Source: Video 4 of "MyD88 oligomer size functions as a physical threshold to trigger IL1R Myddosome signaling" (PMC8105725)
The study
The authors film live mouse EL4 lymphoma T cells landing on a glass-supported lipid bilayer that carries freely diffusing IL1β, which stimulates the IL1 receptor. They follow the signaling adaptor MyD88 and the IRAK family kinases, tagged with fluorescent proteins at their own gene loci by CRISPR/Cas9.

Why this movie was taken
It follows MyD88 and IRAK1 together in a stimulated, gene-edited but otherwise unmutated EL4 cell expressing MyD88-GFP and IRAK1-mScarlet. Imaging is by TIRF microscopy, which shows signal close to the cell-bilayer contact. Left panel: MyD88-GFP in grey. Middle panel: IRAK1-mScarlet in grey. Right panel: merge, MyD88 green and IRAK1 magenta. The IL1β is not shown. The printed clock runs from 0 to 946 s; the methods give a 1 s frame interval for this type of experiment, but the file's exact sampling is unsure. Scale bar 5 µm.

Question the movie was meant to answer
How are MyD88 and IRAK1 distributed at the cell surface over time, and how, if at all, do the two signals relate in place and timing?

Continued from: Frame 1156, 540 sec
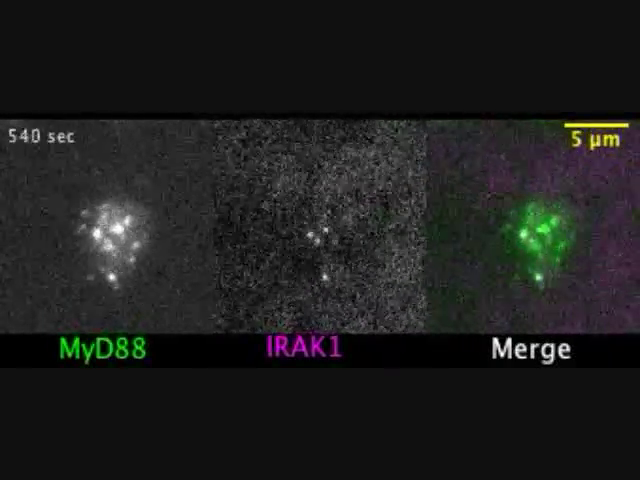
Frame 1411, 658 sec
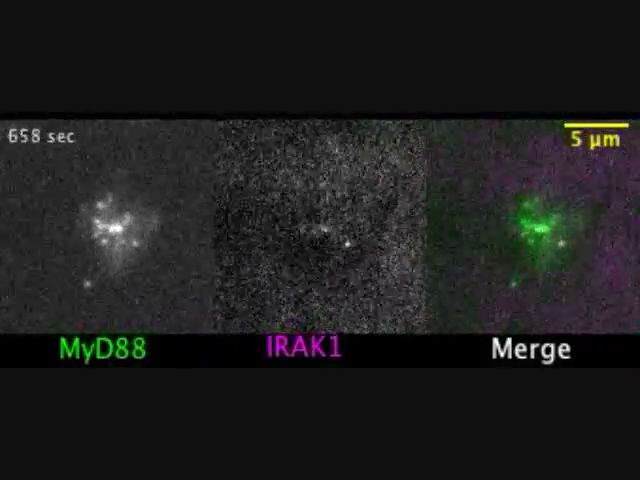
The cell confirms the margin Myddosome begun at 540 s, moves it inward, and loads another edge site. The margin spot sits still on bright MyD88 until about 567 s, then travels about 1.4 µm toward the centre in roughly 10 s, MyD88 and IRAK1 together. At about 0.13 µm/s this fits active actin-driven transport or a quick retraction of the margin, so the complex switched from anchored to mobile. It slows and fades by about 595 s.

At another edge, a MyD88 punctum brightens in place from about 565 s and gains IRAK1 at about 583 s, strong by 598 s. The moving complex is still visible separately then, so this is new recruitment, MyD88 first. It stays almost still for over 60 s, weakening from about 640 s, so it is probably anchored and durable.

The inward-moving pair fades by about 561 s. MyD88 compacts into a bright central bar that carries a distinct IRAK1 spot throughout, about as bright as the edge sites until 590 s and then slowly weaker, with a second spot beside it from about 585 to 640 s. The bar's IRAK1 is still confined to one or two points, so most of the densest scaffold remains kinase-poor. By 658 s a separate MyD88 punctum appears beyond the contact margin, still without detectable IRAK1.

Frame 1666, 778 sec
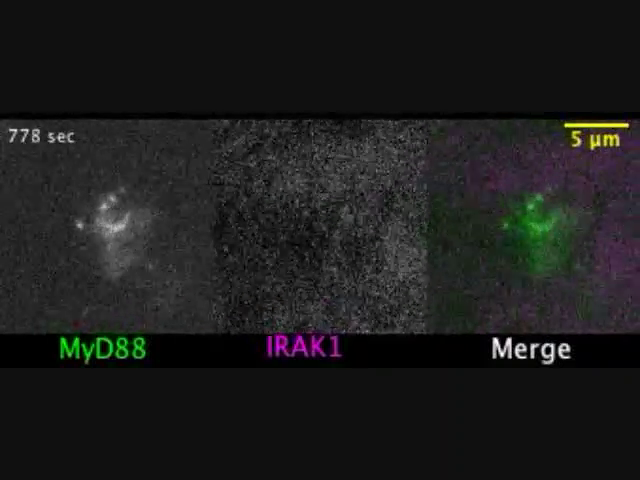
The cell is losing its last two steady IRAK1 sites without clearly building a replacement, while MyD88 assemblies persist. The spot on the central MyD88 bar fades below detection by about 685 s. The anchored edge spot is much weaker by 679 s, still faintly visible in place at 699–705 s, and indistinct afterwards, nearly two minutes after it appeared. Brief, weak IRAK1 appears near the lower margin at 738 s and beside the central cluster at 759 s, but neither persists; by 778 s none is distinct. Kinase release without renewed recruitment would explain this, as would cumulative mScarlet bleaching, which is harder to dismiss now that no bright new spots appear.

A MyD88 punctum at the lower margin stays nearly still from about 679 to 759 s, with fluctuating brightness and no clear IRAK1 on it, then is lost by 778 s; the 738 s spot lies slightly apart. The earlier idea that persistence marks productive assemblies was therefore too simple: lasting MyD88 is not sufficient.

MyD88's central bar breaks up and is replaced by a curved band with nearby puncta, probably through continuing contact and actin remodelling. The outlying punctum seen at 658 s vanished by 679 s, apparently without recruiting IRAK1.

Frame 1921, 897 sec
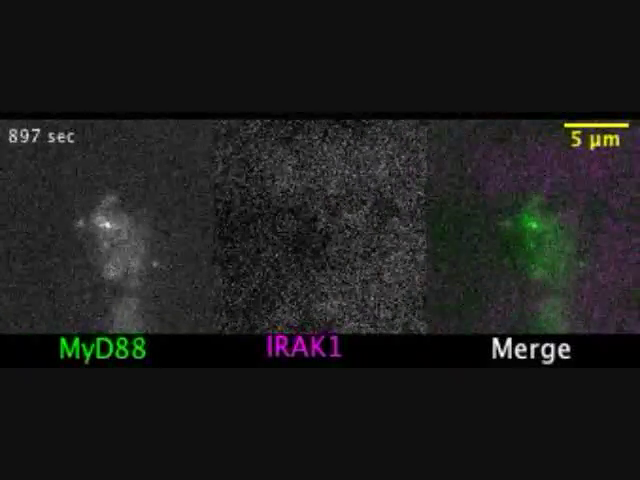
The cell has recruited IRAK1 to one more Myddosome, first briefly and then for about a minute, before that site lost its detectable IRAK1 while the MyD88 scaffold stayed. The upper MyD88 band resolves into puncta, and the brightest is distinct from about 784 s. IRAK1 flashes onto it at 790–792 s, is gone at 798 s, and returns at about 803 s as a compact spot that lasts, with flickering brightness, until about 869 s. The early flash could be a kinase that docked without locking in, as short IRAK1 docking events are known at assembling Myddosomes (PMC13687090). The spot does not fade gradually: it is weak near 848 s, clear again at 858–869 s, and lost within about 4 s by 873 s, yet MyD88 is still bright there at 897 s. This fits scaffold first, kinase recruitment, then kinase release, although bleaching of a few labelled molecules would also be abrupt. The site corrects the impression at 778 s that recruitment had ended: the cell can still load IRAK1 and the label is still detectable.

Other MyD88 puncta come and go in the lower contact and beyond its edge without clear lasting IRAK1, so productive assembly remains rare. A diffuse MyD88 patch below the contact, seen at 798 s and extended again by 897 s, is probably a protrusion touching down repeatedly, though a neighbouring cell cannot be excluded. IRAK1 haze there at 798 s is probably cytosolic.

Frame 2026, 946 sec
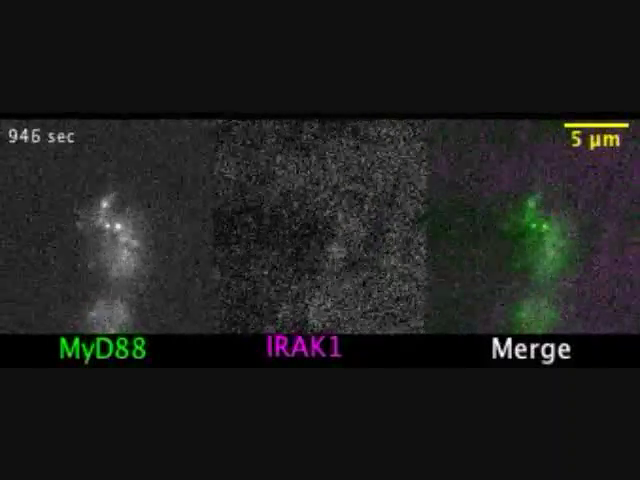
The cell ends the movie still building MyD88 assemblies, but with almost no detectable IRAK1 on them. The MyD88 scaffold that lost IRAK1 by 878 s stays bright and nearly still until 938 s, about a minute without its kinase, strengthening the reading that IRAK1 can leave before MyD88. By 946 s it is dimmer beside a brighter neighbour, with another punctum above; the scaffold may have split, or new assemblies may have formed. None has clear IRAK1, though bleaching may hide weak recruitment.

The MyD88 patch below the contact remains throughout and becomes rounder, so it is now a sustained contact rather than repeated touchdown; whether it belongs to this cell is still uncertain. A compact IRAK1 spot appears there at 938 s but is not distinct at 946 s, so stable recruitment is unconfirmed. Diffuse IRAK1 over the main contact at 946 s is probably cytosolic.

Overall, where timing was clear, MyD88 assembled first, IRAK1 joined only a subset after variable delays, and often left while MyD88 remained.

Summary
IL1β on the bilayer engages IL1 receptors. In this pathway, known from other work, MyD88 then oligomerizes and recruits IRAK4 and IRAK1 into a Myddosome. Here the T cell landed with weak, diffuse MyD88 and no distinct IRAK1 (0 s). A MyD88 punctum formed by 15 s and gained IRAK1 by about 21–26 s. MyD88 assemblies then converged into a C-shaped ring about 2.5 µm across, with IRAK1 in discrete groups on it (167 s), probably gathered by actin flow; IRAK1 at the contact was highest at about 180–240 s. A protrusion started many MyD88 puncta; few gained IRAK1, the first at 253 s. From 284 s, new IRAK1 sites arose mostly at the periphery, some moving inward, while the ring emptied and broke into clusters, two of which reloaded IRAK1 (from about 396 and 437 s). The last steady sites faded by about 700 s. A late site carried IRAK1 from about 803 to 869 s and lost it within seconds while MyD88 stayed. By 946 s MyD88 puncta remained, without distinct IRAK1; kinase release and mScarlet bleaching could both contribute.

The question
The movie answers this well for place and partly for timing. MyD88 forms many puncta and larger clusters, whereas IRAK1 forms few compact spots, nearly all on MyD88 (167, 262, 449 s). MyD88 came first wherever the order could be resolved: by about 5–10 s at the first site (15–26 s), about 17 s at the isolated lobe site (235–253 s), about 10–20 s at four later sites (400–411, 521–537, 565–583 and 784–803 s, this last with a brief visit at 790 s), and over a minute beside the ring (270–347 s). Many MyD88 puncta never showed IRAK1, and IRAK1 often left while MyD88 remained (284–301, 858–897 s). Crowding, membrane height, bleaching and IRAK1's noisy background limit lag and lifetime estimates, and one cell cannot establish frequencies.

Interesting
1. IRAK1 content did not follow MyD88 amount: a small satellite outshone the MyD88-rich ring in IRAK1 (318 s), and one steady MyD88 punctum waited over a minute before loading. IRAK4 activation might decide loading, since in similar cells IRAK4 autophosphorylation gates stable IRAK1 entry (PMC13687090). I am fairly confident of the pattern, not the cause. Triple imaging with active IRAK4 and molecule counting would test it.

2. Several scaffolds outlasted their IRAK1, and some sites dimmed and rebrightened in place (374–385 s; central cluster, 490–552 s). Active Myddosomes may release and reload kinase. I am moderately confident; bleaching and membrane height compete, though MyD88 often held steady as IRAK1 fell. IRAK1 FRAP, IRAK4 inhibition, a membrane marker and varied exposure would separate these.

3. Some IRAK1-positive assemblies moved inward with MyD88 (359–385 s, about 0.04–0.05 µm/s; 567–577 s, about 0.13 µm/s, after sitting still), while others stayed anchored. Actin flow may carry complexes only when receptor tethering is weak. Confidence is low to moderate, since the contact also shrank. Imaging F-actin, blocking actin dynamics after assembly and changing bilayer fluidity would test this.

